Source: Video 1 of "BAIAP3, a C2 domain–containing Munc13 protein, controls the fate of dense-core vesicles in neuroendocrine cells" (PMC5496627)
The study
The authors screen C2 domain-containing proteins by siRNA for roles in regulated secretion from dense-core vesicles in human pancreatic neuroendocrine BON cells, then study one of them, BAIAP3, whose two C2 domains are predicted to bind calcium.

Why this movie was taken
It examines the calcium-dependent behaviour of BAIAP3 in live cells. BON cells co-express mCherry-BAIAP3 (left panel, red), which shows where BAIAP3 is, and GFP-VAMP4 (right panel, green), used to mark the Golgi/TGN. The two panels are the two channels of the same field. Cells are stimulated with 2.5 µM ionomycin, with 2.2 mM calcium outside, to raise intracellular calcium. The methods give one dual-channel confocal image of the equatorial section every 10 s; the file has 9 frames. No clock or scale bar is visible in the frames seen, and the frame at which ionomycin is added is not stated.

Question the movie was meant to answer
Does the distribution of BAIAP3 in the cell change when calcium is raised, and if so where, when and for how long?

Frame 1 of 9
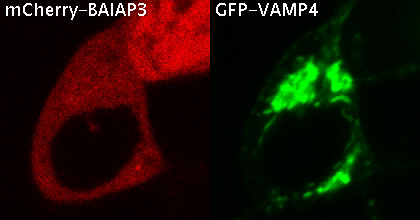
The BON cell is a neuroendocrine cell that packs hormones and amines into dense-core vesicles at the trans-Golgi network (TGN) and releases them when cytosolic calcium rises. VAMP4 is a SNARE that cycles between TGN, endosomes and immature vesicles. Here it fills convoluted ribbons capping one side of the nucleus, with a smaller group along the opposite side and scattered puncta that are probably endosomes or carriers.

BAIAP3 belongs to the Munc13 family, whose members generally help tether membranes or prepare SNAREs for fusion. Its C2 domains are predicted to bind calcium, which in many C2 proteins promotes binding to acidic phospholipids. Ionomycin will raise calcium throughout the cell, testing whether BAIAP3 moves to a membrane, and whether that is the plasma membrane, the VAMP4 compartment or somewhere else.

For now BAIAP3 looks mostly cytosolic: it spreads evenly through the cytoplasm, is largely excluded from the nucleus, and is enriched neither at the cell edge nor over the VAMP4 ribbons. This fits resting calcium, though the time of ionomycin addition is unknown, and a weakly membrane-bound pool could be hidden by the soluble one. The small spot within the nuclear area may be a cytoplasmic infolding. The neighbouring cell contains more BAIAP3 but almost no visible VAMP4, so it can report BAIAP3 movement but not its relation to the TGN.

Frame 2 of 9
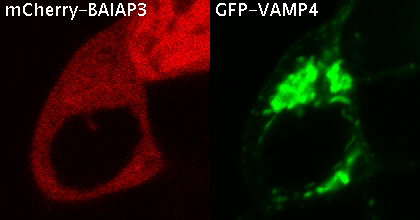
BAIAP3 remains cytosolic over this interval. It still fills the cytoplasm of both cells and has not gathered at the plasma membrane or over the VAMP4 ribbons. Either calcium is still at rest or it has not yet risen enough to drive visible membrane binding; without a calcium reporter, the movie cannot separate these. One small BAIAP3 spot beside the nucleus, next to the VAMP4 strand on the side away from the main ribbons, stays in place but dims. It is probably a small cluster or BAIAP3-bearing organelle, and its dimming could be a slight change of depth.

The VAMP4 ribbons keep their shape while some small peripheral puncta shift or fade, as expected if a stable TGN coexists with mobile endosomes or carriers. This gives a baseline: scattered VAMP4 movement alone should not be read as a calcium response. A faint BAIAP3 stalk ties the spot within the nucleus to the surrounding cytoplasm, and faint VAMP4 signal reaches its mouth, which supports a cytoplasmic infolding. Dark gaps in the neighbour's BAIAP3 are probably organelles that exclude the soluble protein.

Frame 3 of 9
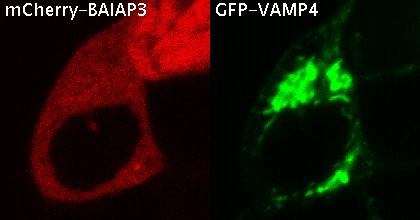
BAIAP3 is still a mainly soluble, cytosolic protein in both cells, with no rim at the plasma membrane and no enrichment over the large VAMP4 ribbons. Nothing yet indicates calcium-driven membrane binding.

The small BAIAP3 spot beside the nucleus brightens again in the same place, in a VAMP4-poor gap along the strand on the side away from the main ribbons. A cluster or organelle that stays put for about 20 s while flickering in brightness is more likely a standing feature near the edge of the optical section than the start of recruitment. Its closeness to VAMP4 does not establish that the two share a membrane.

The VAMP4 ribbons hold their shape, while the thinner strands and puncta shift only slightly. BAIAP3 in the nuclear notch keeps its faint link with the surrounding cytoplasm, which sustains the infolding reading, although the faint VAMP4 at its mouth has dimmed.

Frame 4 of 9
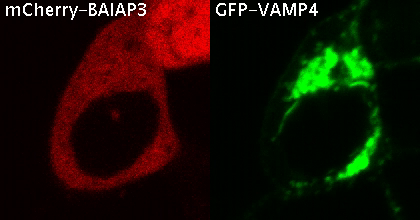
BAIAP3 remains cytosolic in both cells, with no rim at the plasma membrane and no enrichment over the VAMP4 ribbons, so visible calcium-driven recruitment has not begun. Both cells jump together, nuclei and TGN included, which indicates a field shift rather than migration. Adding ionomycin could have disturbed the dish, but the shift alone cannot date the stimulus.

The optical section has probably changed too. The VAMP4 group across the nucleus becomes thicker and brighter, the thin strand along the nucleus can be followed further, and BAIAP3 outlines small dark gaps in the cytoplasm, likely organelles that exclude the soluble protein. A change in depth explains these together better than rapid TGN remodelling, since the main ribbons keep their overall arrangement.

The BAIAP3 spot beside the far VAMP4 strand is no longer distinct; at most a weak one remains in the same gap, which again argues against lasting recruitment. The nuclear spot loses its stalk and looks isolated, as an infolding would if its neck now lies outside the section.

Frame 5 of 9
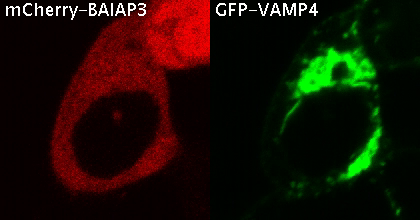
BAIAP3 stays cytosolic in both cells, with no build-up at the plasma membrane or over the VAMP4 ribbons. If calcium has already risen, it has not yet driven visible recruitment; more likely the cells are still at rest, but the movie has no calcium readout to decide.

The clearest change is in the VAMP4 compartment. The two main ribbon masses, joined only by a weak link in the last frame, are now connected by a strong bridge that completes an arch around a VAMP4-poor space beside the nucleus. TGN ribbons are continuous in three dimensions, so a small change in depth could bring an existing bridge into the section, which the earlier weak link supports, although local tubule movement or fusion within 10 s is also possible. BAIAP3 does not concentrate at this bridge and is as strong in the space it encloses as over the arch, so nothing links the change to BAIAP3 binding.

The neighbour's BAIAP3 keeps shallow dim patches, probably organelles that exclude it, and shows no redistribution. The spot within the nucleus moves with the nucleus and remains isolated.

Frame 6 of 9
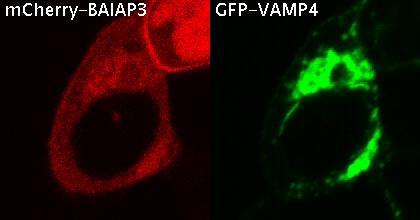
BAIAP3 has left its even cytosolic distribution and begun to gather at membranes, most clearly in the neighbouring cell. There, a sharp rim marks the plasma membrane while BAIAP3 in the cytoplasm just inside it falls by roughly 40%, so existing soluble protein has probably moved to the membrane within about 10 s. A large internal BAIAP3 mass in the neighbour stays bright as the zone around it empties, so part of its BAIAP3 may be held inside. The rim continues along the neighbour's free edge, which makes it mainly that cell's own, although the VAMP4-expressing cell may contribute where they touch.

In that second cell the response is weaker and mostly internal: BAIAP3 becomes mottled over the main VAMP4 ribbons and the group on the opposite side of the nucleus, gaining just over 10% there while the cytosol loses about as much, with only a faint rim on its outer edge. VAMP4 itself hardly changes, so TGN movement or GFP bleed-through does not explain this.

Onset within the same interval in both cells fits an ionomycin-driven calcium rise, with C2 domains probably binding acidic phospholipids. Direct calcium binding is not shown, and overlap at this resolution cannot prove attachment to VAMP4 membranes.

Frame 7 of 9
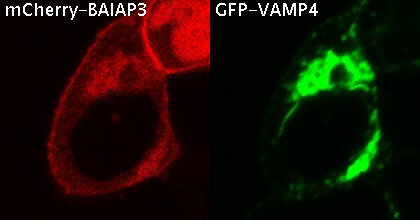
BAIAP3 in the VAMP4-expressing cell now lines the plasma membrane as well as the internal membranes. A distinct rim forms along its free edges, with BAIAP3 in the cytoplasm just behind it down by roughly a quarter. Over the main VAMP4 ribbons and the group across the nucleus BAIAP3 stays about as bright as before while the soluble pool around them shrinks, so these sites stand out more strongly. The cytosol is therefore probably supplying mainly the plasma membrane in this interval, while the internal pool is at least retained.

The internal pattern now resembles the VAMP4 compartment more closely: BAIAP3 leaves a dim hole where the VAMP4 arch encloses its gap. VAMP4 itself barely changes, so BAIAP3 is probably being held on a standing TGN/endosomal compartment, although nearby membranes could share this outline.

The neighbour keeps its strong rim, so recruitment there lasts beyond one interval. This cell's distinct rim lags by about one frame, perhaps because calcium rose later or less, or because its weaker BAIAP3 signal hid an early rim. With ionomycin raising calcium throughout the cell, the two destinations more likely reflect membrane lipids or binding partners than local calcium alone.

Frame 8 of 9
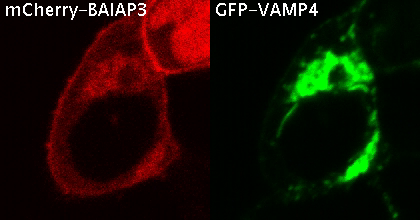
BAIAP3 holds its new distribution, perhaps already easing slightly: in the VAMP4-expressing cell it still lines the plasma membrane and stays enriched over the VAMP4 ribbons on both sides of the nucleus, with no further build-up and a drop of roughly a tenth in how far each stands out. Recruitment was therefore fast, complete within about 20 s, and is now at or just past its peak. Ionomycin probably keeps calcium high enough to hold most BAIAP3 on membranes, perhaps through continual exchange with the remaining cytosolic pool, although slow release after an earlier calcium peak would look the same.

The VAMP4 arch and BAIAP3's dim hole inside it both persist, which strengthens the match to this standing compartment without proving a shared membrane.

In the neighbour, the rim persists, about a tenth dimmer where the cells touch, but its cytoplasm has not refilled, so this is too slight to call dissociation. A large internal BAIAP3 mass also remains there; it could be that cell's own perinuclear membranes, but without visible VAMP4 its identity is open.

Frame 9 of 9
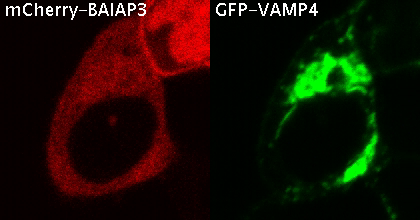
BAIAP3 has come off the plasma membrane in the VAMP4-expressing cell and largely returned to the cytosol within one interval. The rim is gone and the dimmed cytoplasm has almost refilled, so the bound protein has probably redistributed. Release from the internal sites is incomplete: BAIAP3 is still somewhat stronger over the main VAMP4 ribbons, and the dim hole inside the arch keeps a little under half its contrast; little extra remains over the group across the nucleus. VAMP4 ribbons and their arch persist, so BAIAP3 is leaving a standing compartment. Recruitment was thus reversible, lasting roughly 20–40 s here, apart from this internal remainder.

Release starting from both membranes suggests a shared cause, most likely falling calcium as pumps clear it or ionomycin action wanes; Munc13-1 co-recruited with Doc2B in PC12 cells also leaves the plasma membrane after brief calcium rises (PMC3775473). Calcium-triggered phosphoinositide loss could also release BAIAP3, but would less readily explain both sites. The spot within the nucleus brightens as the cytosol refills, modestly supporting an infolding that holds soluble BAIAP3.

The neighbour has hardly released its BAIAP3: its free-edge rim is little changed and the cytoplasm inside stays depleted. Its rim dims mainly where the cells touch, partly perhaps because the other cell's share has gone. Its calcium may stay higher.

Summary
BAIAP3 acts here as a mostly soluble protein that binds membranes briefly, probably when cytosolic calcium rises. Times assume 10 s per frame from frame 1. From 0 to 40 s (frames 1–5), it fills the cytoplasm of both BON cells and concentrates neither at the plasma membrane nor over the VAMP4 ribbons. Around 50 s (frame 6), it forms a sharp rim in the neighbouring cell and a weaker, mainly internal pattern in the VAMP4-expressing cell. By 60–70 s, the latter has both a plasma membrane rim and enrichment over VAMP4 ribbons on both sides of the nucleus, while the cytoplasm between dims by about a quarter, so existing protein has probably redistributed. By 80 s, BAIAP3 is largely cytosolic again in that cell, with some left over the main ribbons, but the neighbour keeps its rim and its depleted cytoplasm. VAMP4 ribbons change little throughout recruitment and release, so BAIAP3 probably visits a standing TGN/endosomal compartment. In C2 proteins generally, calcium promotes binding to acidic phospholipids, which could explain this behaviour.

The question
BAIAP3 does change its distribution, moving from cytosol to the plasma membrane and to a VAMP4-rich perinuclear region. Frames 1–5 show the cytosolic baseline, frame 6 the onset, frames 7–8 the strongest double localization, and frame 9 the release. In the VAMP4-expressing cell, recruitment lasts about 20–40 s, with a little under half of the contrast around the main VAMP4 arch still present at 80 s; in the neighbour it lasts at least 30 s and outlasts the movie. Where and when are therefore clear within 10 s sampling, and how long only for the first cell's plasma membrane. Attribution to calcium is only partly answered: ionomycin's addition is unmarked, calcium is not measured, and there is no calcium-free control. Overlap at this resolution also cannot prove binding to VAMP4 membranes.

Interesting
1. The neighbour keeps its BAIAP3 on membranes: at 80 s its free-edge rim is little changed and its cytoplasm has not refilled, when the other cell's rim has gone. Its calcium may stay higher, or its greater BAIAP3 expression may leave more bound protein. The difference is clear, but with one cell each the cause is a guess. Imaging a calcium indicator alongside BAIAP3 across expression levels would separate these.

2. In the VAMP4-expressing cell, internal enrichment is visible by 50 s, before a distinct plasma membrane rim, and partly remains at 80 s after the rim has gone. Internal membranes may bind BAIAP3 at lower calcium, or a weak rim may be hidden by soluble protein at both ends. The order is moderately clear in this one cell, its cause a guess; faster imaging with a plasma membrane marker, graded calcium and separate C2-domain mutants would test it.

3. BAIAP3 leaves a dim hole where the VAMP4 arch encloses a gap (clearest at 60–70 s), although before recruitment it is as strong in the gap as over the arch. Soluble BAIAP3 can therefore enter the gap, which may be ribbon-poor pericentriolar cytoplasm, with BAIAP3 binding the surrounding membranes. The match is convincing, the gap's identity open; super-resolution imaging with TGN, endosome and centrosome markers would identify it.

